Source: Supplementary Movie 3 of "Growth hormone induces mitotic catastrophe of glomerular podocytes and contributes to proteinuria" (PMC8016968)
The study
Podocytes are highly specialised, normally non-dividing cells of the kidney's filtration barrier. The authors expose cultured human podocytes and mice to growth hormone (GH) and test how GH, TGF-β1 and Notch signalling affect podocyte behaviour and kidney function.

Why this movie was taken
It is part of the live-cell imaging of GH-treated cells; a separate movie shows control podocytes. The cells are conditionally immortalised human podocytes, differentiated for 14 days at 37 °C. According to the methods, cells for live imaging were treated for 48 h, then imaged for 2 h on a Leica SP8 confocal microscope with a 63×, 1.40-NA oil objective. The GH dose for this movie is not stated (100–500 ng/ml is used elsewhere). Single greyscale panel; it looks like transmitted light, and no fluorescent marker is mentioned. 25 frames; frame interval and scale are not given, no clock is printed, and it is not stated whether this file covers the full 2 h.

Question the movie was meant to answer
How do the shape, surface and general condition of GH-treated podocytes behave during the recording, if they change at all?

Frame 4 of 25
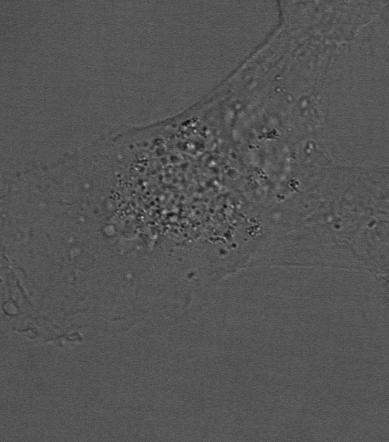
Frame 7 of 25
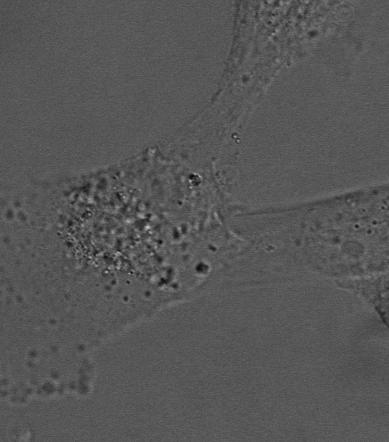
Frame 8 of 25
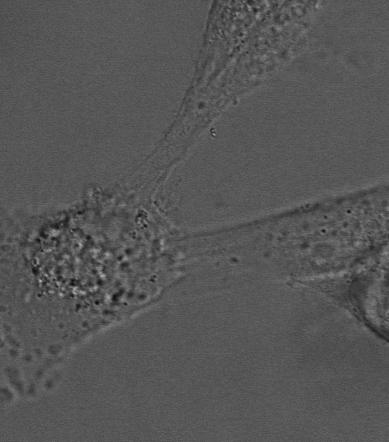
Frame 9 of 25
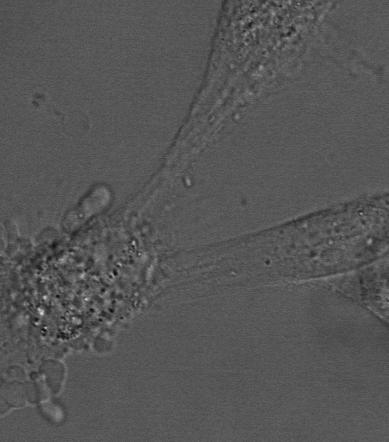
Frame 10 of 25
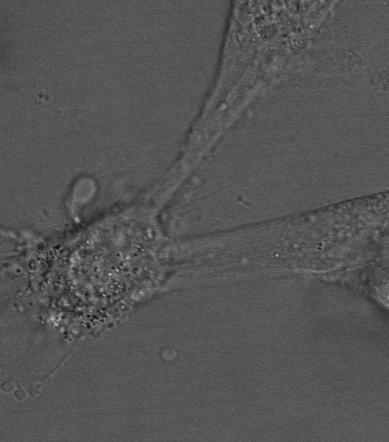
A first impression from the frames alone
The front changes from folded ruffles to rounded spots before blebbing starts abruptly. Seen: in frames 1-4 the front carries thin curved folds. By frames 6-8 these are replaced by separate rounded spots at the far margin, and at frame 9 clear blebs and long bulges surround the cell. Established: ruffles need branched actin pushing the membrane, while blebs need membrane lifting from a weak or contracted cortex. Inference: the cell may lose protrusive actin locally before contractility takes over, so the spots could be an early warning of the switch. Focus shifts in frames 5-8 could make folds look like spots, and the front is partly at or beyond the field edge by then.

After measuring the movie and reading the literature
Beaded cell front before blebbing, sharpened by focus
One growth-hormone-treated kidney cell's front looks folded, then beaded, then covered in blisters, but the focus shifts about when the beads appear, so they cannot be called an early warning of blistering.

The key tests cannot be run. Only one of the cells in these three movies blebs, there is no membrane, actin or myosin marker, and there is no z-stack. So whether beads predict blebbing, and what causes them, stays untested.

A moving podocyte pushes out a thin sheet whose edge folds back as ruffles. The first reader saw the folds replaced by spots, then sudden blebs, and proposed that failing protrusive actin warns of contractile takeover.

The change of shape is in the pixels of this one cell. In frames 1-6 round objects make up 6-19% of the dark margin area; in frames 7-8 they make up 52% and 70%, with 10 and 11 spots. It survives equal-sized boxes and most settings, though ranges overlap at the extremes. The measure sees dark discs only: it scores zero in frame 9, when large blebs are obvious. Loops and scallops already appear in frames 4-6; spots also lie behind the margin. Onset is less clean than stated: knobs appear in frame 8, and frame 10 shows a smooth lamella with small rings where frame 9 had large blebs.

Focus is a serious confounder. Measured over fixed columns, the lower cell edge is mixed in frames 5-6 and turns bright in frame 7, just when the spots appear; debris unseen before frame 9 is visible afterwards. A 3-px blur of frame 6 makes six of seven objects round. Simulated defocus of the folds in frames 1-3 gives at most 0.42, but frames 4 and 5 reach 0.64 and 0.53, so defocus may explain much of the effect. Against pure focus, bright interior spots do not fall as dark ones rise. I infer a real break-up of folds into loops, exaggerated optically; a mostly optical origin is a close rival.

The other GH movie has ruffles scoring 0.08-0.14 and no whole-cell blebbing, yet two boxes with rings, granules and debris score 0.43 and 0.51. That weakens any claim that round spots mean coming blebs. The control keeps its ruffled front in sampled frames, under different optics.

The paper uses this cell as evidence of apoptosis. Supplementary Fig. 4C skips the beaded stage, and Fig. 5C shows fixed cells with caspase-positive round bodies. Migrating precursors with small blebs on lamellae (PMC4773234) and the Arp2/3-inhibition switch (PMC4072770) are known. What is left is one unreplicated example.

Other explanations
1. Mostly focus (about 0.35): vesicles, granules and loops were present throughout and turn dark when defocused. For: interior spots darken in the same frames; edge brightens at frame 7; simulated frames 4-5 reach 0.53-0.64. Against: bright interior spots do not fall in step (5.0 to 6.9 per 10^4 px2, frames 6 to 7); frame-3 folds stay linear.
2. Local loss of protrusive actin then contractile takeover (about 0.1). For: order of shapes; Arp2/3-inhibited cells behave alike. Against: no marker; a lamella is still seen at the front in frame 10; one cell.
3. Macropinosomes from closing ruffles as sole cause (at most 0.05). For: closed loops in frame 4, bodies behind the margin. Against: cannot be tracked at this interval.
4. Retraction remnants (very low). Against: spots lie at and inside the margin. Advance or retraction before frame 9 is not measurable.

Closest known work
Nearest opened: PMC4773234, mesenchymal precursors with lamellipodia combined with small blebs at the leading edge, smaller and less dynamic than on rounded cells. Same: small blebs on a lamella. Differs: spontaneous in migrating cells, not before collapse. PMC4072770 (opened): Arp2/3 inhibition in MCF10A abolishes persistent lamellipodia and increases blebs and pseudopods. Same: the proposed switch. Differs: drug or knockdown, markers, epithelial cells. Abstracts only: PMC8042443 and PMC8323222, Rac1/lamellipodia versus RhoA or ROCK/blebs; PMC11139034, caspase-cleaved ROCK1 and apoptotic blebbing. Podocyte searches returned no time-lapse of this sequence in the openings shown. Left as new: only the example, one GH-treated podocyte with a beaded front shortly before blebbing.

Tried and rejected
Spectral centroid of granules as a focus measure: window landed on different regions, no clear trend. Debris-patch variance: box missed jittering debris. First edge search used different sites; the fixed-column repeat moved the firm brightening from frame 6 to 7. Bright-to-dark inversion test: bright spots did not fall, inconclusive. Numerical refocusing: ringing, could not identify objects. Frame 10 score: 0.00 to 1.00 with settings, unusable. Front speed not computed: no fixed mark before frame 9.

